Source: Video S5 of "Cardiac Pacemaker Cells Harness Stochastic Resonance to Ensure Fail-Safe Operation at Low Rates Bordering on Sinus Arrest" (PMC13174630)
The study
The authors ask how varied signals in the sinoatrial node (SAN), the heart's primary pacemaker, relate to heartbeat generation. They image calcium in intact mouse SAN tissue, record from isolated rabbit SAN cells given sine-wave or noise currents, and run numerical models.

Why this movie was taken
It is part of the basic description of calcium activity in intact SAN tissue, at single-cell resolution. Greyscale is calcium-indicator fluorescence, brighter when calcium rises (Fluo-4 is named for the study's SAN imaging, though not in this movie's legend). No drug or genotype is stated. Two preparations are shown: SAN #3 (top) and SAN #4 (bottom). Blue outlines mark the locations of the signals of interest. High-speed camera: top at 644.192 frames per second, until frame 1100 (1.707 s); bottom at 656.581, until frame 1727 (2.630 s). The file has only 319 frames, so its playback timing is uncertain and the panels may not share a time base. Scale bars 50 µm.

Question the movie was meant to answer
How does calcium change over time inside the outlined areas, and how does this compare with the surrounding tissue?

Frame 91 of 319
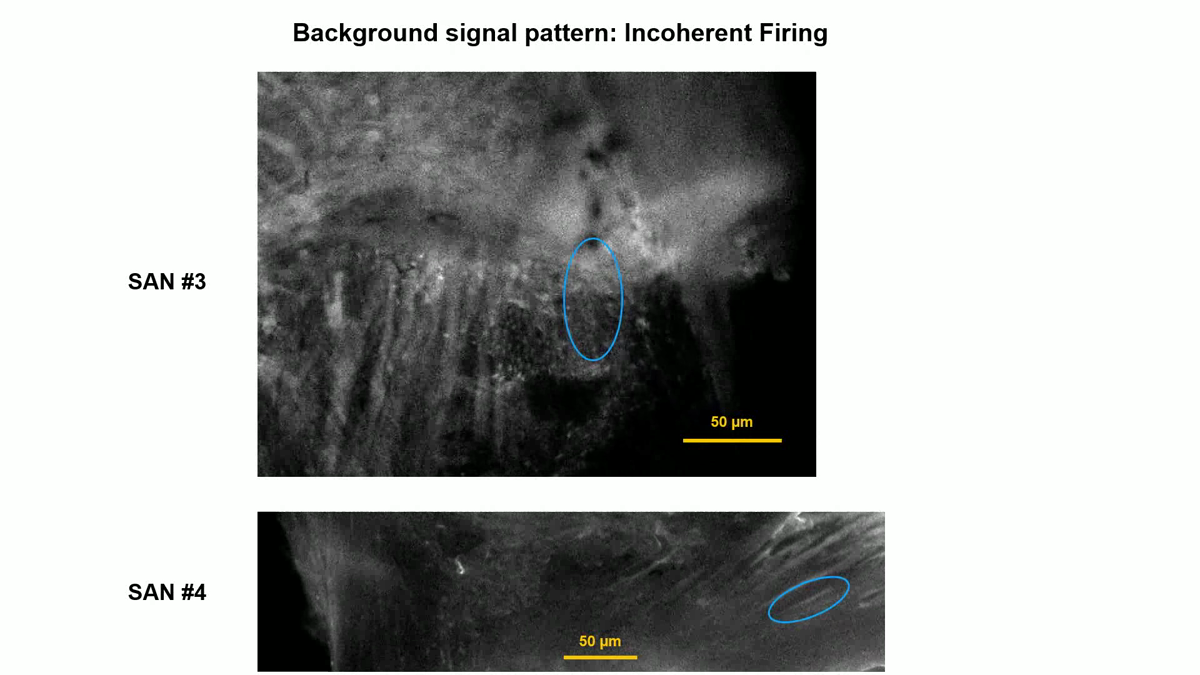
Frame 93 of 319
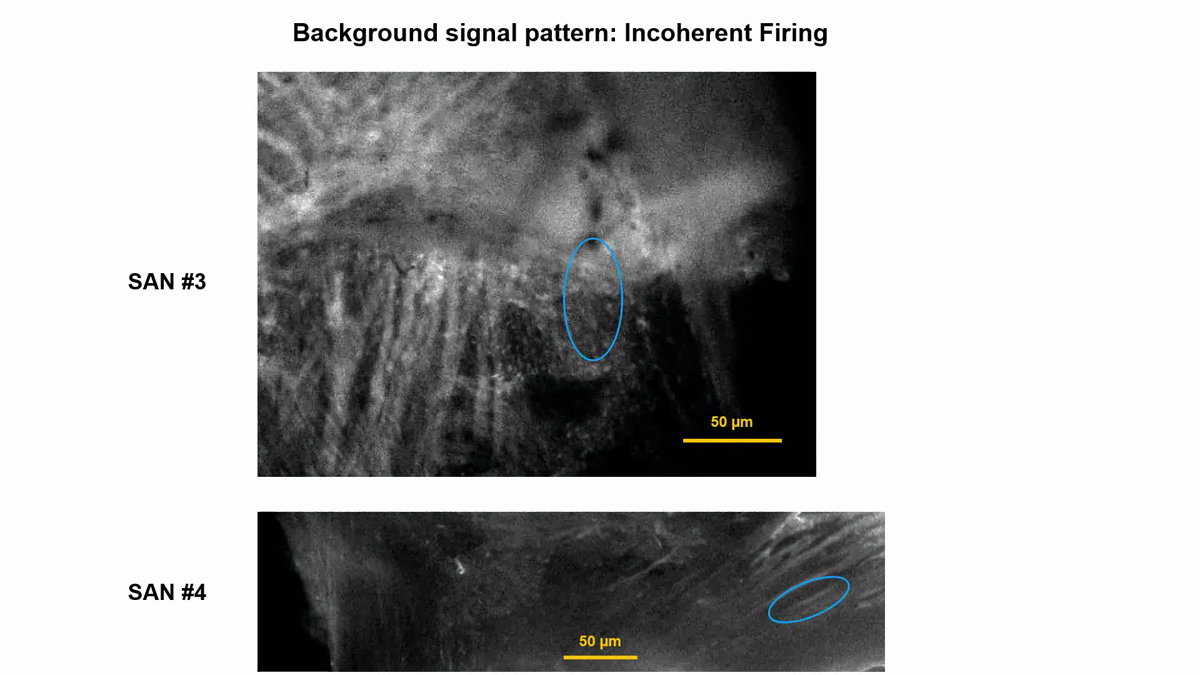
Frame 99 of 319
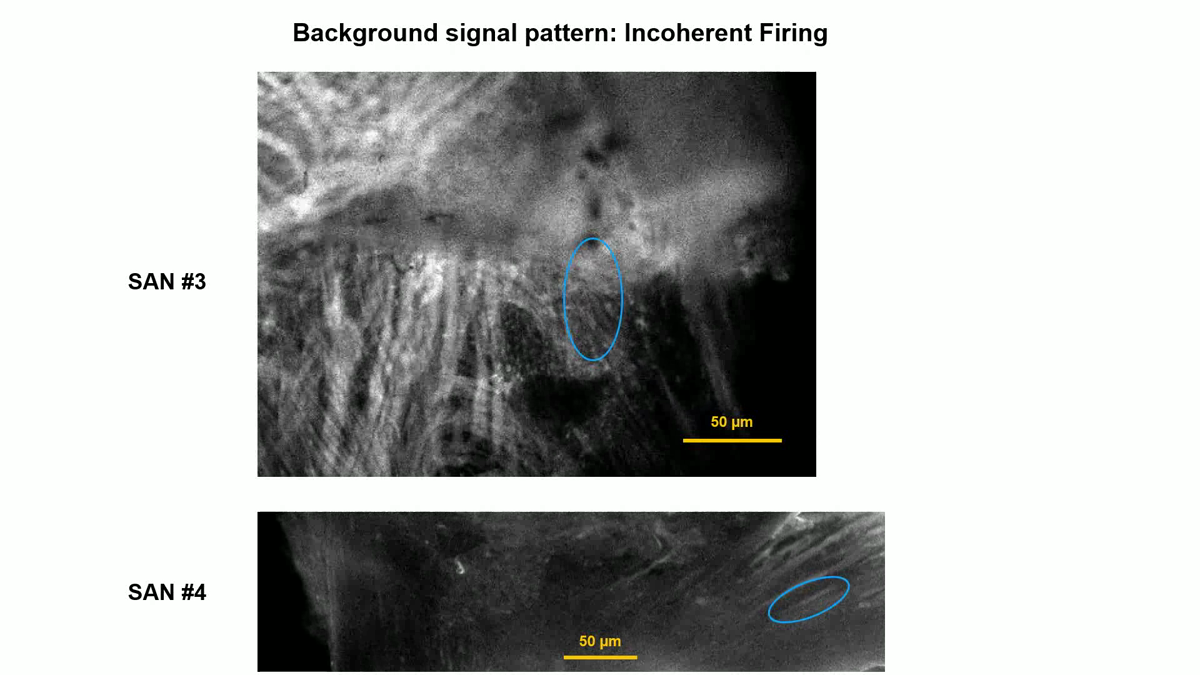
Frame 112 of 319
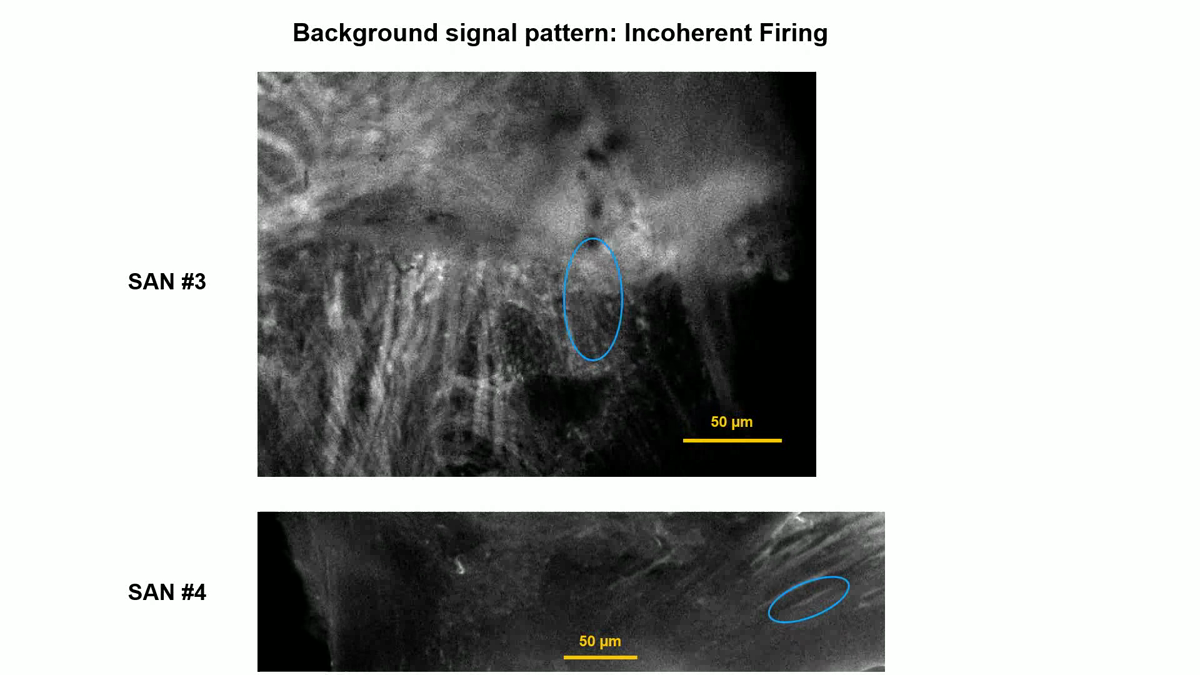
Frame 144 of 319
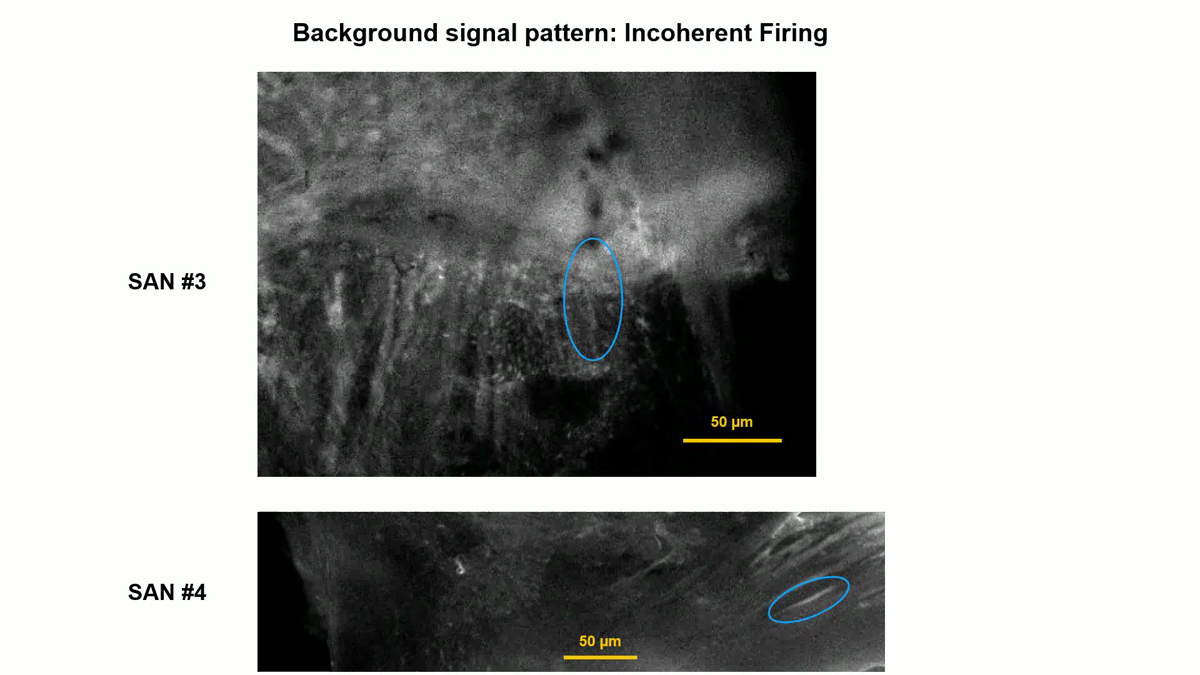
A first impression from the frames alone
One slender cell fires alone while every neighbour is relaxing. Seen: the cell starts rising near frame 112, about 22 movie frames after the second tissue onset. It peaks near frame 124 and fades by about 150, while the long parallel cells and bundles dim. Light scattered from dimming neighbours could not cause this. About 30 µm of its length rises within some two frames, and the transient lasts about as long as the neighbours' transients. Inference: a cell-wide, action-potential-like event is more likely than a slow calcium wave. Calcium alone cannot prove that an action potential occurred.

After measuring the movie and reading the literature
One pacemaker-node cell fires between tissue beats
In one piece of mouse heart pacemaker tissue, one slender cell shows no calcium response of its own at any of three recorded tissue beats and makes a single flash along its visible length while its neighbours relax, an event the authors themselves outlined and called incoherent firing.

No voltage was recorded from this cell, so whether it fired an action potential is untested. What can be tested is whether a single cell rises alone, all along its length, while its surroundings relax. In one cell and one event, it does.

The outlined SAN #3 cell, about 30 µm long, brightens as the bundles dim. Its signal minus its flanks is half-risen at frame 115.4, peaks at 124 and is half-gone by 135, about 28 quiet standard deviations high. The tissue had fired 23 frames earlier. A change confined to one cell outline, opposite in sign to its surroundings, is not scatter, and it is far from the loop seam described below.

At 3 of 3 distinct tissue beats the cell shows no response of its own: the cell-minus-flank change is within 0.5 grey level of zero, against 38 for the event. It also stays quiet at the same phase after the other two beats. So it is not a cell running late on every beat; a single late capture cannot be excluded.

The half-width, 19.7 frames, matches the bundle's 20. Template fits show no delay along the cell, but simple half-rise and half-fall times suggest the upper end may lead by one to two frames or more, and rise and tail are slightly slower than the bundle's. The one wave measured in Video S3 gives a plainly oblique band. An action-potential-like transient is the best reading (about 65%); fast or multi-site store release is the main rival.

Other evidence narrows the claim. The second outlined cell, in SAN #4, also fires once off-beat but lasts 46 frames against 15-17 around it, so only 1 of 2 outlined cells has an ordinary duration. An unmarked SAN #3 cell has a prolonged transient in beat three. No measured repeat came from three other movies: Video S6 onsets could not be timed.

The file also misleads: SAN #3 loops, frames 239-319 repeating 1-81, and the panels differ in time base. If 238 frames span 1.707 s, the half-width is about 141 ms and the delay about 165 ms (inference).

The paper already reports this. Its text cites this movie for 'incoherent firing, i.e. local AP-like signals out of synchrony with the global transient', and the legend agrees. Figure 1 does not plot the cell. Earlier work describes cells of differing rates and non-firing cells. What remains is measurement of one event, hence the low score.

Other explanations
1. Slow intracellular calcium wave, about 5%: no clear front, unlike Video S3; movies have different time bases, so the comparison is of shape. 
2. Near-synchronous multi-site store release, or a fast wave, without an action potential, about 20%: favoured by the small drift along the cell and slower rise and tail; not excluded by calcium alone. 
3. Non-myocyte cell (interstitial or vascular), about 8%: would explain no response to beats; matched half-width argues against; no marker. 
4. Artefact (scatter, focus, motion, loop seam), about 2%: flanks fall as the cell rises, change is confined to one cell outline, seam is at 238/239. 
5. Occasional late capture of the second beat by slow conduction: consistent capture is excluded (absent after 2 of 2 other beats), one occasional late capture is not; overlaps the best reading, since it too would be an action potential.

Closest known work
PMC13174630 (source, opened): nearest; it reports and outlines this very event. Left as new: only measurements on one event (no cell-specific response at 3 of 3 beats, half-width, spread along the cell) and the loop. 
PMC9780451 (opened): intact SAN cells generate action potentials of different rates or stay non-firing; general statement, no such event measured in the passages read. 
PMC7641277 (opened): mouse SAN explants, subthreshold signals and waves, mainly HCN4FEA; differs from a cell-wide off-beat transient. 
PMC8259512 (opened): isolated mouse SAN cells fire irregularly, in bursts or not at all. 
PMC10150214 (opened): review, calcium signals and their timing variable among SAN cells. 
PMC9665107 and PMC9665104: not in the open collection, so not tested.

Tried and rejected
Scatter: flanks fall as the cell rises. 
Slow wave: no oblique front; Video S3 shows one. 
Four independent beats: the fourth is the first, looped; the shorter last interval is the splice. 
Recurrence at the same phase: absent in 2 of 2 other beats. 
Panel-wide silence of other cells: not true in beat three. 
Not obtained: Video S6 onsets; a line fit or flank-corrected beat response for SAN #4, whose spread was judged by eye from the kymograph and whose trace shows small rises at later beats. One script failed and was rerun.

